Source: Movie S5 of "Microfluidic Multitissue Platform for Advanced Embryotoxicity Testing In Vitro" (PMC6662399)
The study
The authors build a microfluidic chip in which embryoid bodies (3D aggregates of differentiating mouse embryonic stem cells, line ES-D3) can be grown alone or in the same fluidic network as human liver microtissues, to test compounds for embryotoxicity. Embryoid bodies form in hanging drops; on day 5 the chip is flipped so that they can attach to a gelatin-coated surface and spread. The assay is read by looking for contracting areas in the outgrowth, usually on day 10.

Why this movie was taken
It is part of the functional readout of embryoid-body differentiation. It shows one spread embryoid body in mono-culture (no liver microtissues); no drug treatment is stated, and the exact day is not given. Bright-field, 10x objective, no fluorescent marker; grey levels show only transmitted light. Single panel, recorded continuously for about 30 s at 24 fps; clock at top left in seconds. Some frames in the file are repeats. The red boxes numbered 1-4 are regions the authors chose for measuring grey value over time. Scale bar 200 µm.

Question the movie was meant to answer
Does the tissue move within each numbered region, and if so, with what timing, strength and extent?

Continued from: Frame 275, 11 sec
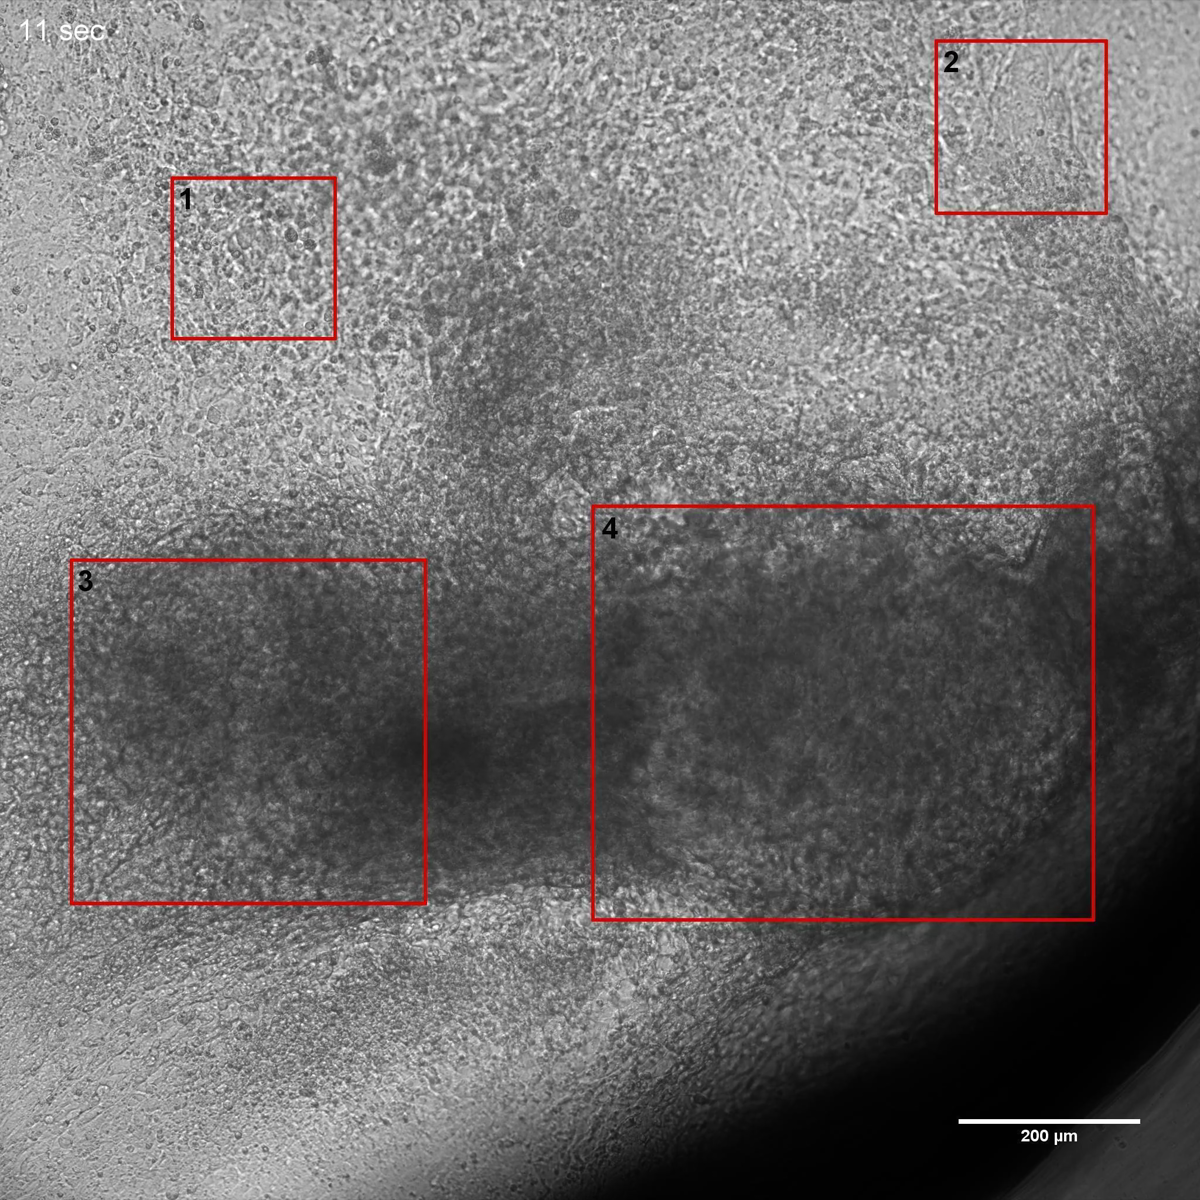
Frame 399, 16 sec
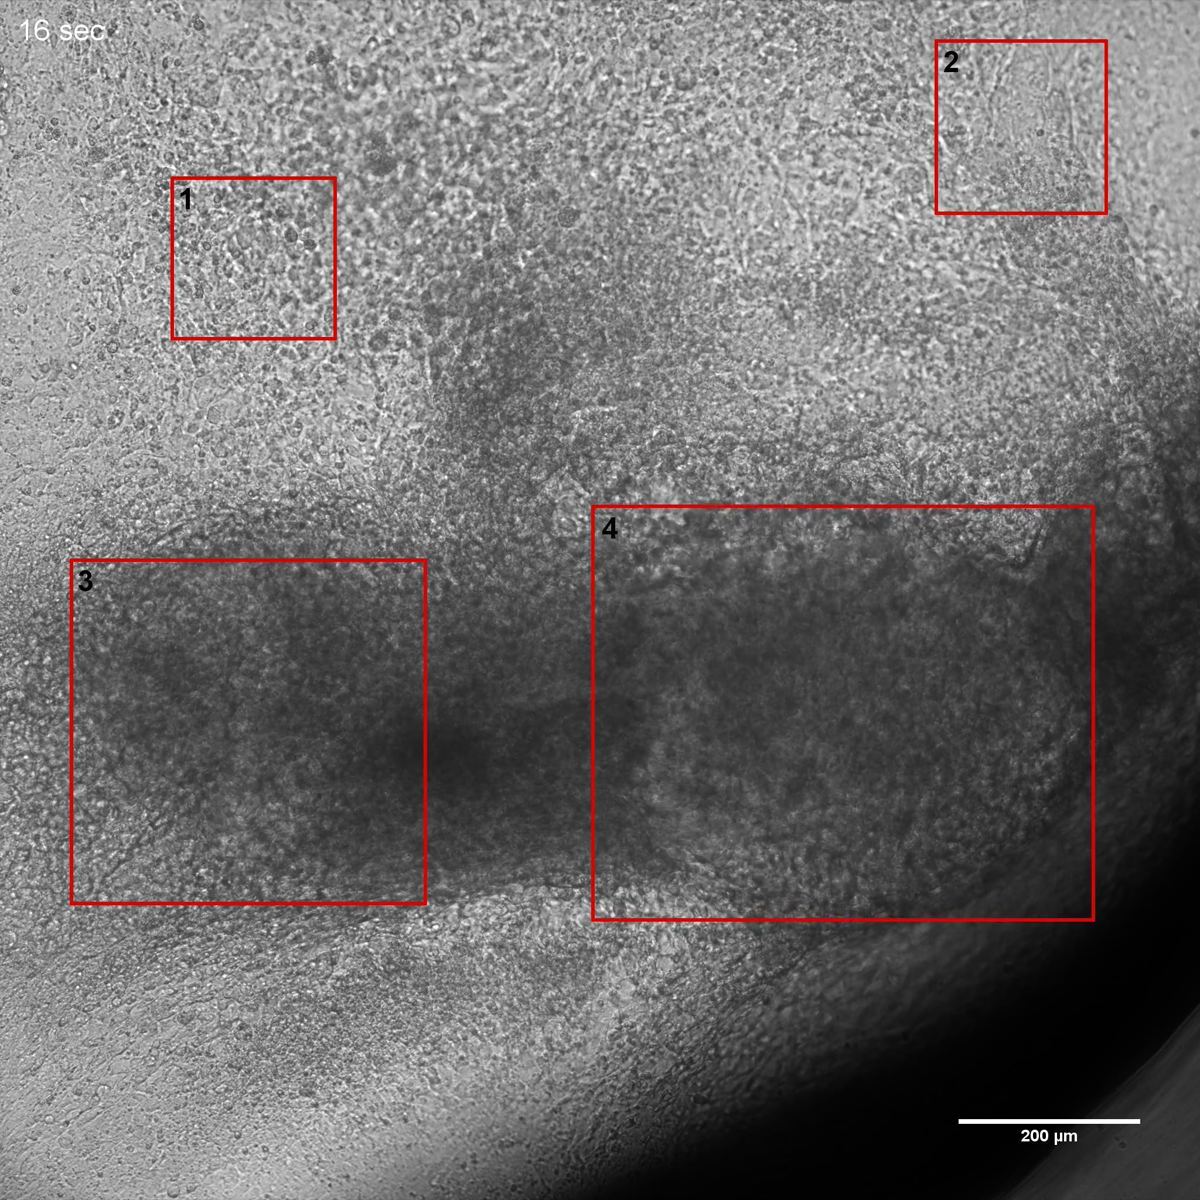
The muscle patches beat regularly again, and their order repeats. Region 4 contracts six times, about 0.8 s apart or roughly 73 beats per minute, drawing its upper edge and outer border inward and releasing them within about 0.2 s each time. Region 2 twitches once after every beat, with a delay of about 0.2 to 0.3 s. Region 3 contracts three times, following alternate beats of region 4 by about 0.2 s. Region 1 makes two slow, tiny twitches nearly 3 s apart: one almost coincides with a region 4 beat and the other follows one by about 0.3 s, so its rhythm is not fixed to region 4.

The recurring order from region 4 to region 3 strengthens the case for a link between the mounds, with region 3 responding to only every second beat. Electrical conduction with intermittent block is one explanation. Mechanical signalling is another: separate cardiac spheroids can beat in synchrony when coupled only through a shared movable surface (PMC8313529), and each contraction of region 4 visibly tugs the bridge side of region 3.

The relaxed mound matches its earlier shape, giving no sign of contracture or detachment.

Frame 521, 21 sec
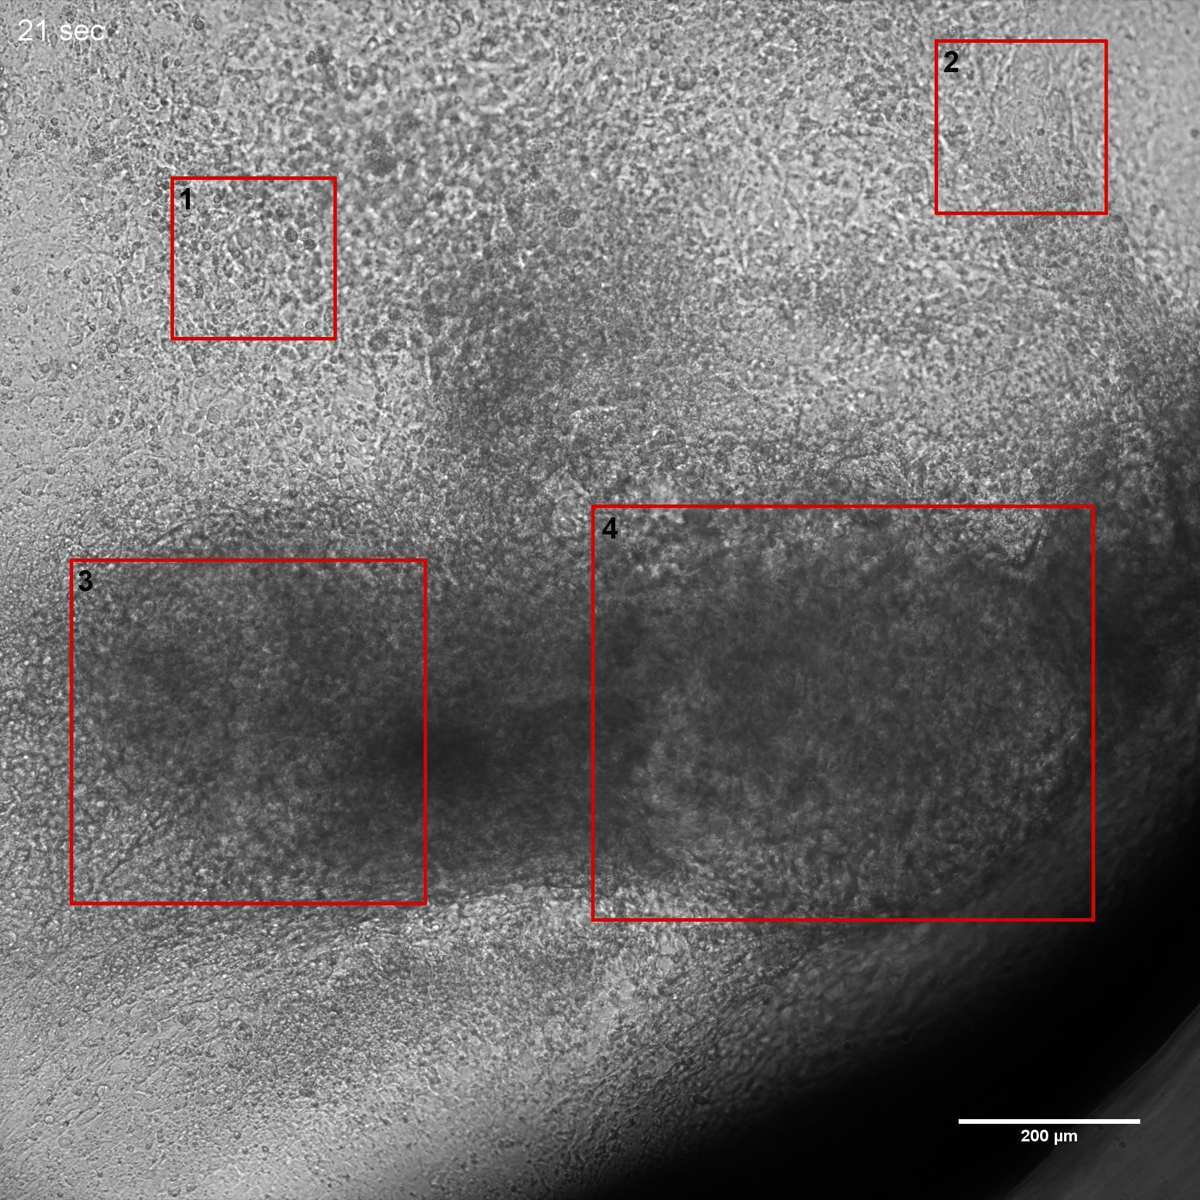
The muscle in region 4 beats six more times, about 0.8 s apart, and its last beat shows the two phases well: fast shortening, then slower relaxation. The mound rests for about 0.4 s. Within about 0.1 s its borders draw inward while much of its interior becomes smoother, and over the next quarter second nearly all of that displacement is released. This asymmetry fits cardiomyocytes in general, where calcium release is abrupt and nearly simultaneous across coupled cells, while calcium removal and cross-bridge detachment take longer. No calcium was measured here.

Region 2 twitches about 0.25 to 0.3 s after each beat and is contracted in the current frame. Its tissue snaps and recoils in little more than a tenth of a second at half size, the briefest twitch of the four. Region 3 contracts three times, again after alternate beats and by about 0.1 to 0.2 s, so the 2:1 pattern persists. Region 1 twitches twice, about 2.3 s apart, without a constant place in region 4's cycle; a separate, slower pacemaker fits that best.

The resting borders closely match those five seconds earlier, so the tissue still shows no contracture or detachment.

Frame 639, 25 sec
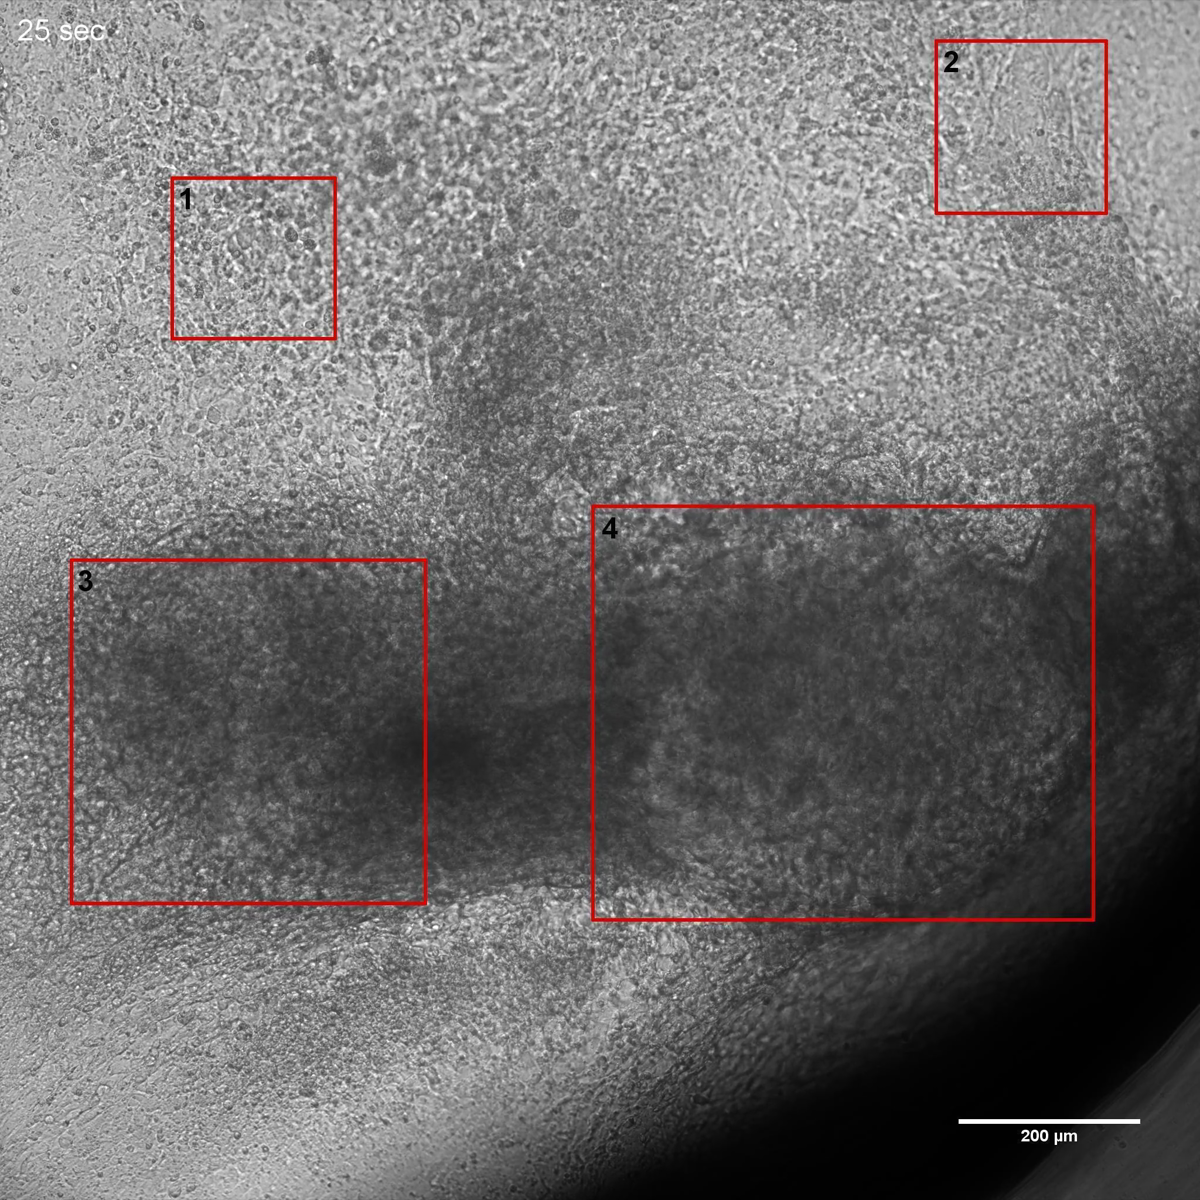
The four muscle patches are still active at 25 seconds, but their timing relative to each other loosens. Region 4 contracts six times at intervals of about 0.7 to 0.9 s with undiminished displacement, and after its latest beat the notch is back within about 0.6 µm of rest. Region 2 still answers each beat but sooner, sometimes only about 0.1 s later. Region 3 contracts four times: it follows two beats in a row, skips one, then follows the next two, the last after nearly 0.4 s. Region 1 twitches twice, both times almost together with region 4, which it had not done consistently before.

If region 3 had simply recovered its excitability sooner, conduction block would ease in this way. The varying delays, however, also fit weakly coupled pacemakers that pull on each other without locking fully. Region 1's sliding position in the cycle favours an independent rhythm there.

Relaxation costs energy too: in cardiac muscle generally, ATP releases myosin from actin and powers the pump returning calcium to the sarcoplasmic reticulum. Repeated, nearly complete relaxation suggests that ATP supply keeps pace with beating, though it was not measured.

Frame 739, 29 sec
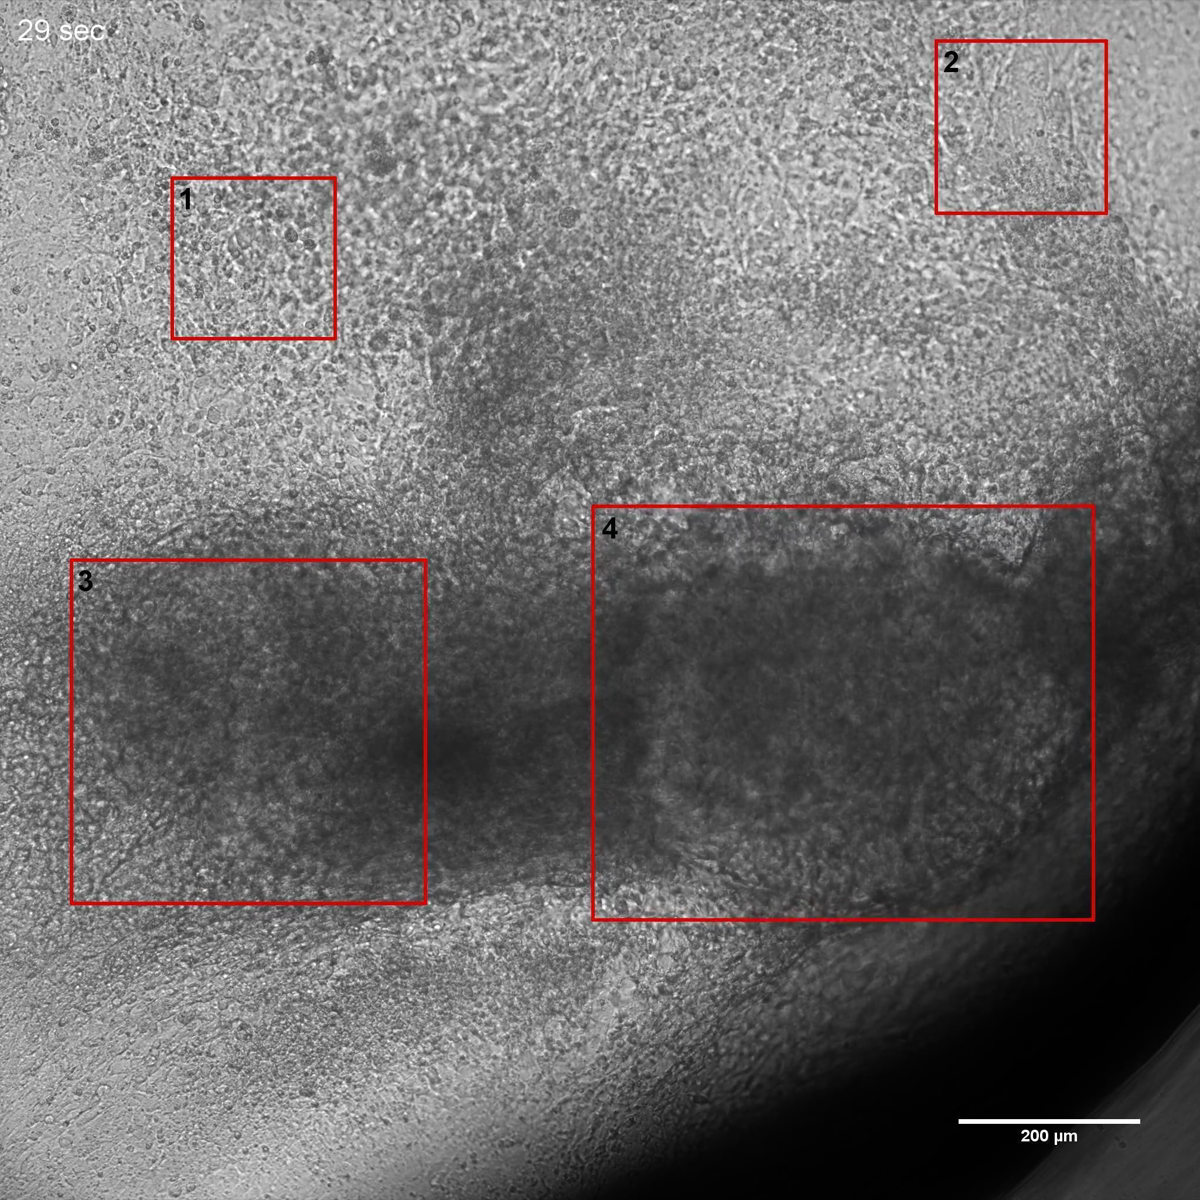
The muscle in region 4 is caught shortened again at 29 seconds, at the end of a complete beat-to-beat cycle. Its last contraction follows the previous one by about 0.7 s; over the interval its beats average about 0.8 s apart, or roughly 73 per minute. The upper notch is drawn inward by 8 to 9 µm and the outer border by about 10 µm compared with rest, the same as in the first contraction, so the muscle shows no fatigue. Each onset caught partway, as at the start of this interval, begins in the lower part of the mound.

Region 2 twitches five times, once per beat, now about 0.2 s after region 4. Region 3 follows three successive beats and then skips the next, so its response is no longer strictly alternate. Region 1 twitches twice, about 2.1 s apart, and its last one begins before region 4's final beat and is still held in the current frame. That beat of region 4 cannot have triggered it.

Functional muscle is thus present in all four regions, with different strength, size and rhythm. Regions 4 and 2 behave as if coupled, region 3 as a partial follower and region 1 as a largely separate pacemaker; cell identity was not stained.

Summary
This embryoid body has produced at least four patches of spontaneously beating muscle, one in each numbered region, almost certainly cardiomyocytes, though no marker confirms it. Pacemaking cells probably bring each patch to threshold, gap junctions spread the excitation, and calcium drives shortening; matrix and passive neighbours then recoil as calcium is cleared. Region 4 is the strongest. Its contractions start in the lower part of the mound and reach the upper margin within roughly 0.1 s. Region 2 usually twitches 0.2 to 0.3 s after each of its beats, region 3 about 0.2 s after, mostly following every second beat, and region 1 on a slow rhythm of its own.

Region 4 beats about 0.9 s apart until roughly 8 s. From 8 to 10 s the twitches of all four regions are crowded and abnormally brief, probably because frames were lost. Regular beating then resumes about 0.8 s apart up to 29 s. Resting margins return to within a fraction of a micrometre and contraction size is unchanged, so there is no contracture, detachment or fatigue.

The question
Yes: tissue moves in all four regions, and differently in each. Region 4 contracts about 65 times per minute early and 73 later, by roughly 10 µm at its margins, for about 0.2 s at half size. It drags outgrowth well beyond the box and tugs the bridge side of region 3 by about 2 µm. Region 3 converges on its own centre by up to 4 µm, about 32 times per minute at first and somewhat faster later, in a strip extending below its box. Region 2 has the same rate as region 4 but moves only 2 to 3 µm, in a patch about 200 µm across, for little more than 0.1 s. Region 1 tightens by about 0.5 µm over less than 100 µm, 22 to 24 times per minute, with twitches lasting about 0.4 s. Displacement is not force, and rates assume the clock is right.

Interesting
First, regions 4 and 2 keep a 1:1 rhythm and region 3 a mostly 2:1 one, with long delays. This could be slow conduction with intermittent block; each fibroblast added between cultured cardiomyocytes delays conduction (PMC3123623). Mechanical coupling is also possible, since cardiac spheroids can synchronise through a shared surface (PMC8313529), as are entrained pacemakers. I am confident of the pattern, not the cause. Multielectrode or calcium mapping, then cutting the bridge or blocking gap junctions, would separate them.

Second, region 1 slides through region 4's cycle and its last twitch precedes region 4's beat. A separate pacemaker is likely; a weakly coupled one is possible. A longer recording would test whether it ever locks. Because the patches differ so much, scoring an embryoid body only as beating or not would miss the loss of a weak patch such as this one.

Third, after 10 s the intervals in all four regions shorten, by about a tenth in regions 1, 2 and 4, and the twitches of regions 3 and 4 shorten by about as much. Warming could do this, but so could a change in true frame rate after the lost frames. I am moderately sure that the cause is common to all patches. Original timestamps would decide, followed by recording at controlled temperature.

